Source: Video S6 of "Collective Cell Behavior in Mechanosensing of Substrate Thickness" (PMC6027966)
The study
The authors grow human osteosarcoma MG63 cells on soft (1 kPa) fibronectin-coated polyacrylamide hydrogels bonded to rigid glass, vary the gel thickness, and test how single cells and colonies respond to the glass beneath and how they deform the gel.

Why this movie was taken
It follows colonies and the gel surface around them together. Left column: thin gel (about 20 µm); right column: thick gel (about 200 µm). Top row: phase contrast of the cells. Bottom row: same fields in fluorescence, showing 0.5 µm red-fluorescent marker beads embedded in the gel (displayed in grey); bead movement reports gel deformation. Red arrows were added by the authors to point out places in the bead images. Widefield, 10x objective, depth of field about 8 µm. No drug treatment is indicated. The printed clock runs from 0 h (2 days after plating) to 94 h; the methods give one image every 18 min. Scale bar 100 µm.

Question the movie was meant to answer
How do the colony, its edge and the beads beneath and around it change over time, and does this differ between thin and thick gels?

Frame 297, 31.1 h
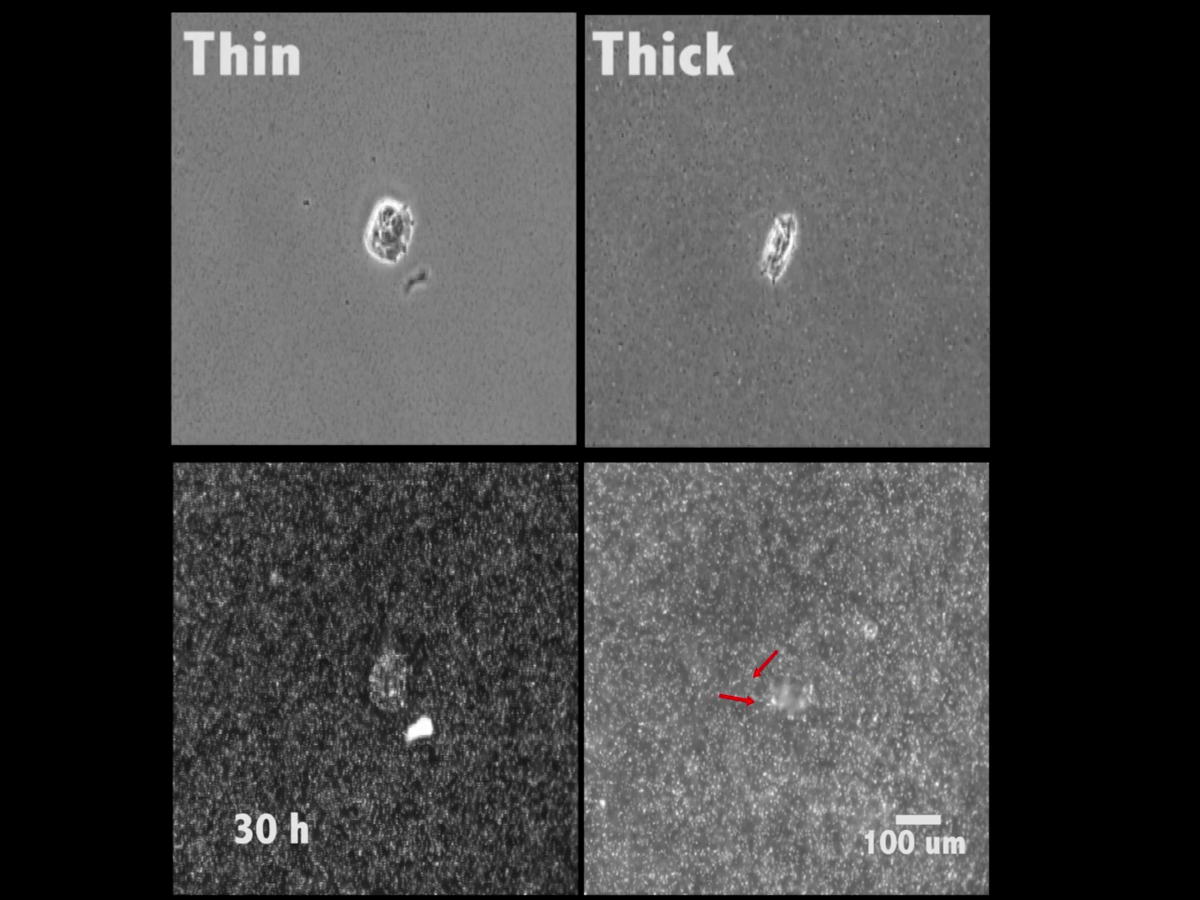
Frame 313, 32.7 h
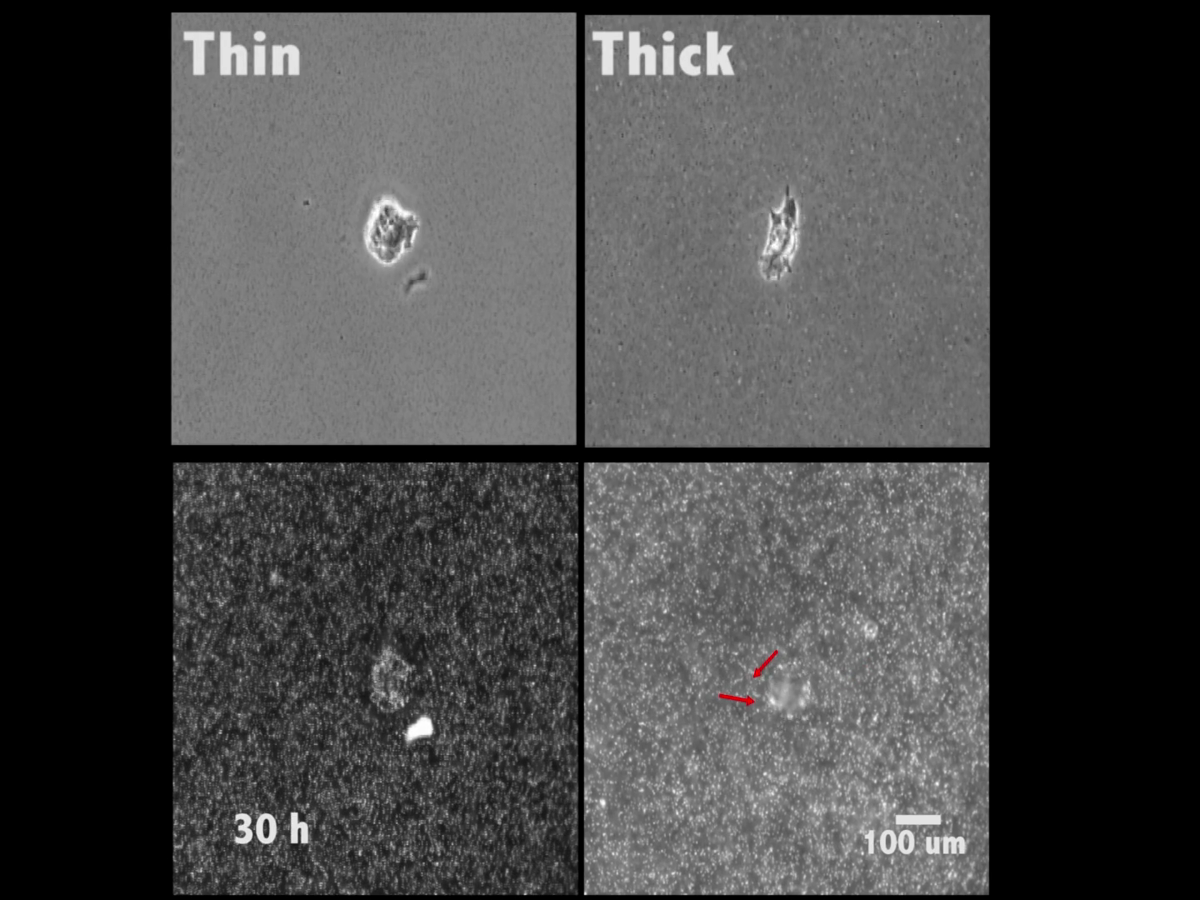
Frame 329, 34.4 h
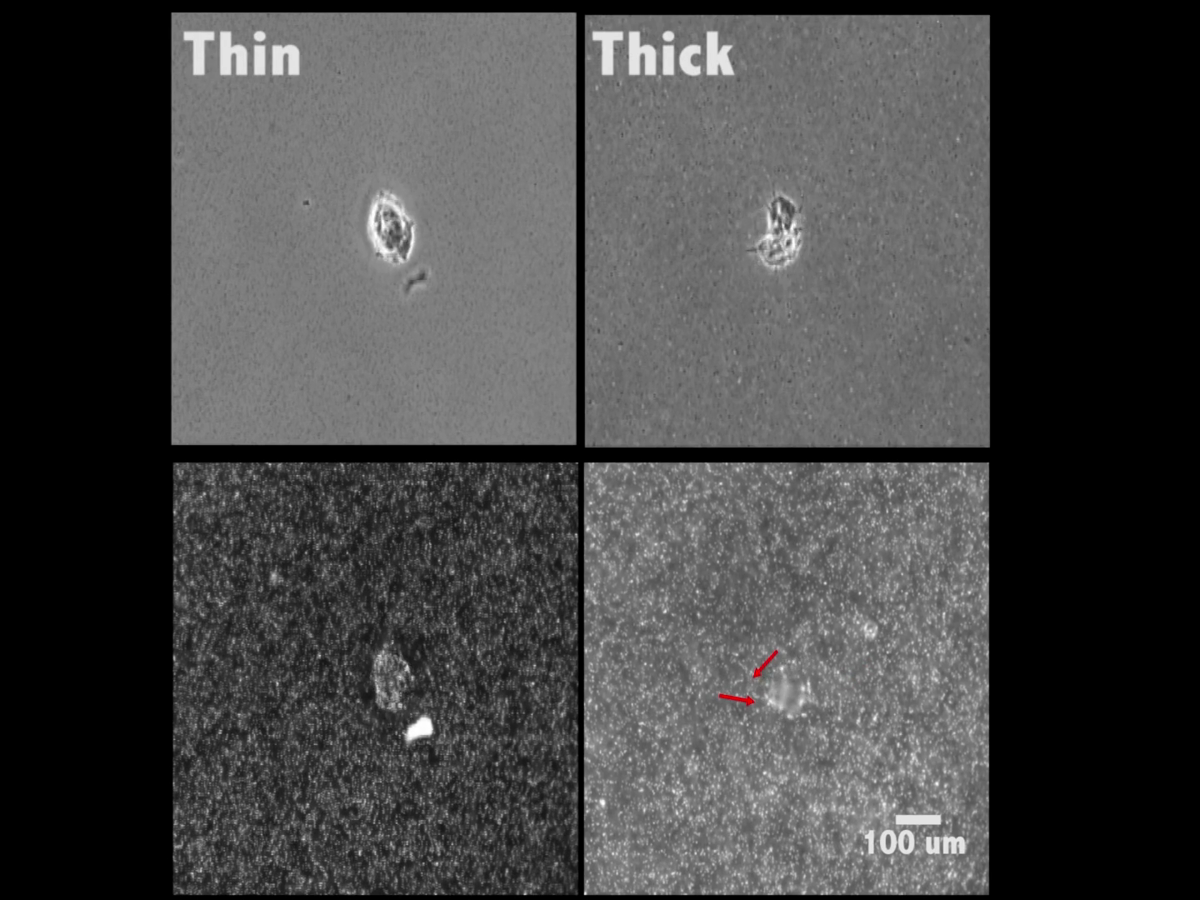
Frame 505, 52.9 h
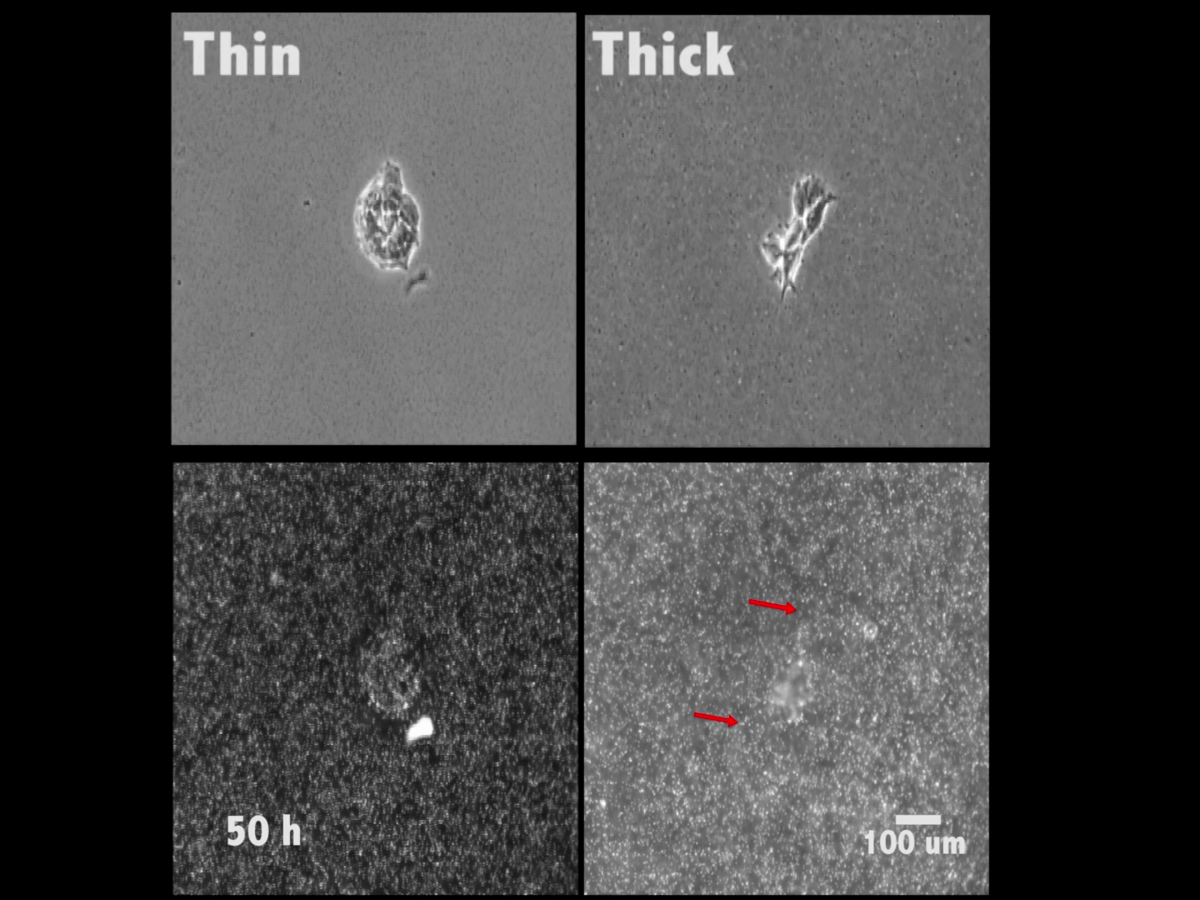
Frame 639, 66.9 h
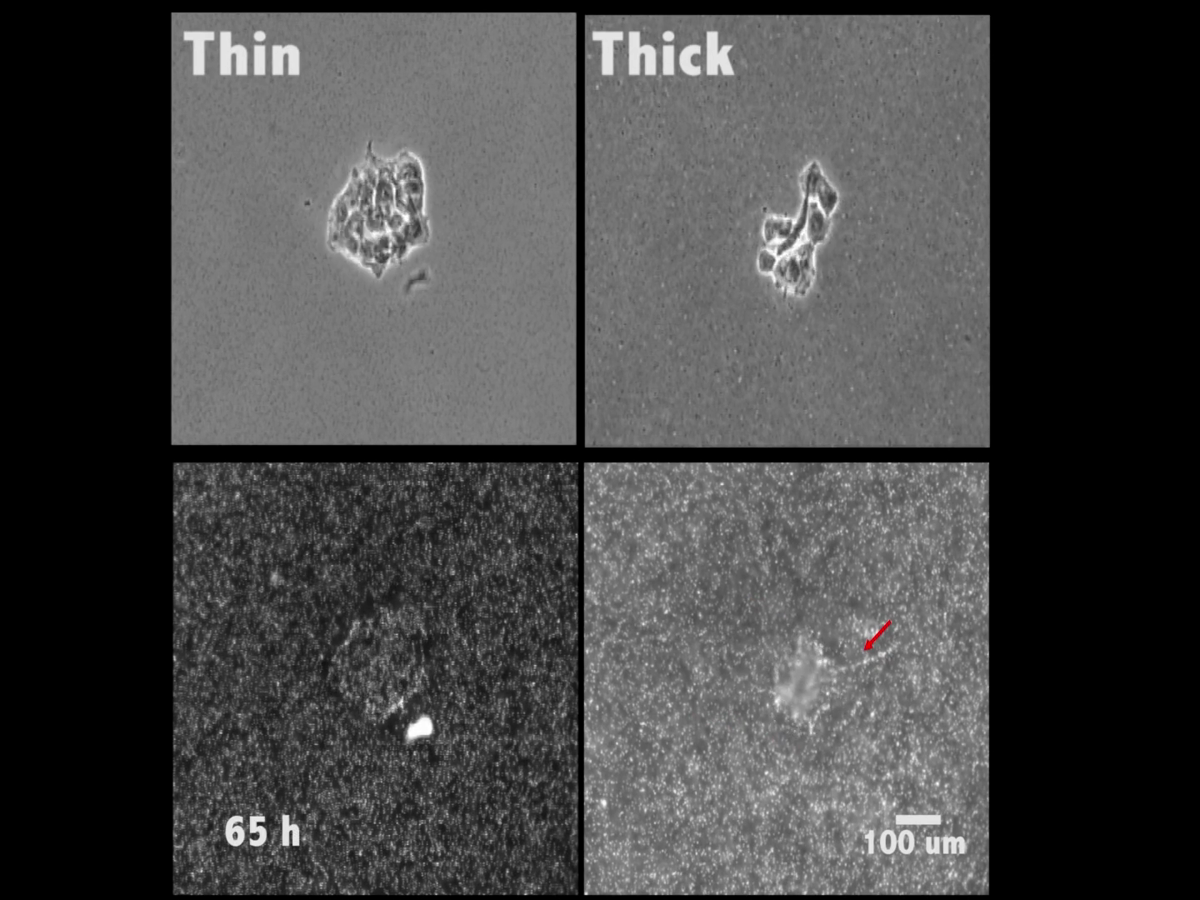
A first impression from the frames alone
Thin-gel colony switches from a tall, self-smoothing oval to a spreading sheet at about 42-45 h. For about 40 h the thin-gel colony behaves like a cohesive drop: every bulge and spike is drawn back and the strong halo persists. Around 42-43 h the kymograph shows its far edge break up and then climb almost steadily to the end. The halo thins, cell bodies become distinct, and points separated by concave edges replace the smooth outline. The change looks more like a threshold than gradual growth. It resembles an active wetting transition, in which pooled traction on the gel overcomes cell-cell and cortical tension once the colony is large enough. That mechanism is a guess. Rising cell number, fibronectin deposited by the cells or slow adhesion maturation could give the same timing.

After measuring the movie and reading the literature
One thin-gel colony speeds up and slowly flattens
One clump of bone-cancer cells on a thin soft gel expands faster after about 45 hours of filming and flattens slowly, but no sharp switch is shown, and the source paper already reports that such colonies flatten as they grow.

The claim was that a colony of MG63 cells on thin soft gel switches at 42-45 h from a cohesive drop to a spreading sheet. The tests that would establish a switch came out against it or could not be run. Growth cannot be told from smooth acceleration up to 70 h, one of two thin colonies shows it, and height, cell number, cohesion and traction were not measurable.

What is seen is an acceleration in one colony. Its area doubles about every 38 h early and every 17 h later, with a fitted change at 46 h. Removing the bright halo keeps the acceleration but shortens the early doubling time to 28-35 h, so some of the apparent early stalling is optical. The change is not a splice, drift or lighting jump. Bright, piled-up material declines over some thirty hours. The rim halo does not fade and the outline does not become measurably more concave at 42-45 h. Lobes, spikes and cell bodies are already visible before 40 h.

Other colonies do not share the timing. The independent thin-gel colony in Video S3 shows discrete cells in what looks like one layer by 21-25 h, grows fast from early on and then slows. Videos S1 and mmc5 appear to repeat that colony; the S2 colony is flat from the start. The thick-gel colony in this movie loosens at 31-34 h and later rounds up, so loosening is not peculiar to thin gel.

The modest reading is that a compact colony flattened gradually as it grew. The paper reports that relation: small thin-gel colonies are domes and large ones monolayers (Fig. 3A), cells become discrete and phase-dark as area rises, and morphologies diverge with growth. Its figure built on this video concerns pinches and pseudopodia (Fig. 6). It plots no area time course.

Active wetting is untested. Displacement beside the colony rises without a step, and the larger rise farther out comes later, as the edge approaches. Wetting of spheroids into monolayers is already described with measured traction in another system (PMC12442610). Both thin colonies begin to change near 25,000 um2, but by different markers picked afterwards and with uncertain scale, so this is a weak lead. Measuring onset area in the authors' 13 recorded colonies would test it. What is left as new is one colony's change of pace.

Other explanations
(1) Active wetting threshold, traction overcoming cohesion: about 10%. FOR: acceleration in S6; its area then (about 25,000 um2) is near that at which the S3 thin colony's dark fraction jumps (24,000-26,000 um2, 30-36 h), chosen after the fact with different markers. AGAINST: break no better than a smooth curve to 70 h; S3 has no growth break there; flattening is slow; bead displacement shows no step: 79-136 um from the centre, inward 0.9 um at 31.5 h, 1.5 at 40-42 h, 2.3 at 46 h, 1.5 at 50 h; at 136-204 um, 0.8 um at 50 h and 3.0 at 63 h, after the acceleration. Beads are not traction, and those under the colony were untrackable.
(2) Clock since plating, deposited fibronectin or adhesion maturation: about 12%. FOR: the S6 thick colony loosens at about 31-34 h (bright fraction 0.66 to 0.31 by 40 h, solidity 0.83 by 45 h). AGAINST: no common time in 4 of 4 colonies measured; S3 thick has no matching loosening.
(3) Measurement artefact, mainly halo inflating small areas: about 8%. AGAINST: acceleration survives halo removal; edge motion visible by eye. FOR: halo exaggerates the early slow phase.

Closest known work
PMC6027966 (source; opened): same size-linked dome-to-sheet change on thin gels; only the timing and acceleration in one colony is left as new. PMC12442610 (opened at passages): breast carcinoma spheroids turn from 3D mass to monolayer, described as active wetting balancing traction, contractility and surface tension; same idea, but RAB5A-driven, pre-formed spheroids, on glass and 15 kPa PDMS over hours, with traction measured. Abstract openings only: PMC11908352 (IRSp53 and active wetting), PMC8786814 (cluster durotaxis theory), PMC5691206 (aggregate spreading). From memory, untested: Perez-Gonzalez 2019 (critical size), Douezan 2011, Guo 2006.

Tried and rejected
Common switch time in four colonies: rejected. Sharp halo loss or concavity: not found. Discrete break against smooth acceleration: not separable up to 70 h. Bead step before the change: not found outside the colony; under it tracking failed. 95th-percentile brightness: no usable break (14-43 h). Breaks in the thick and S3 colonies move with the fit window (S6 thick 67 h, 20.5 h or 15.5 h), showing this method returns breaks easily. First segmentation printed nothing and was rewritten; scale registration was weak or failed. Not runnable: cell counts, height, perturbation, more colonies.

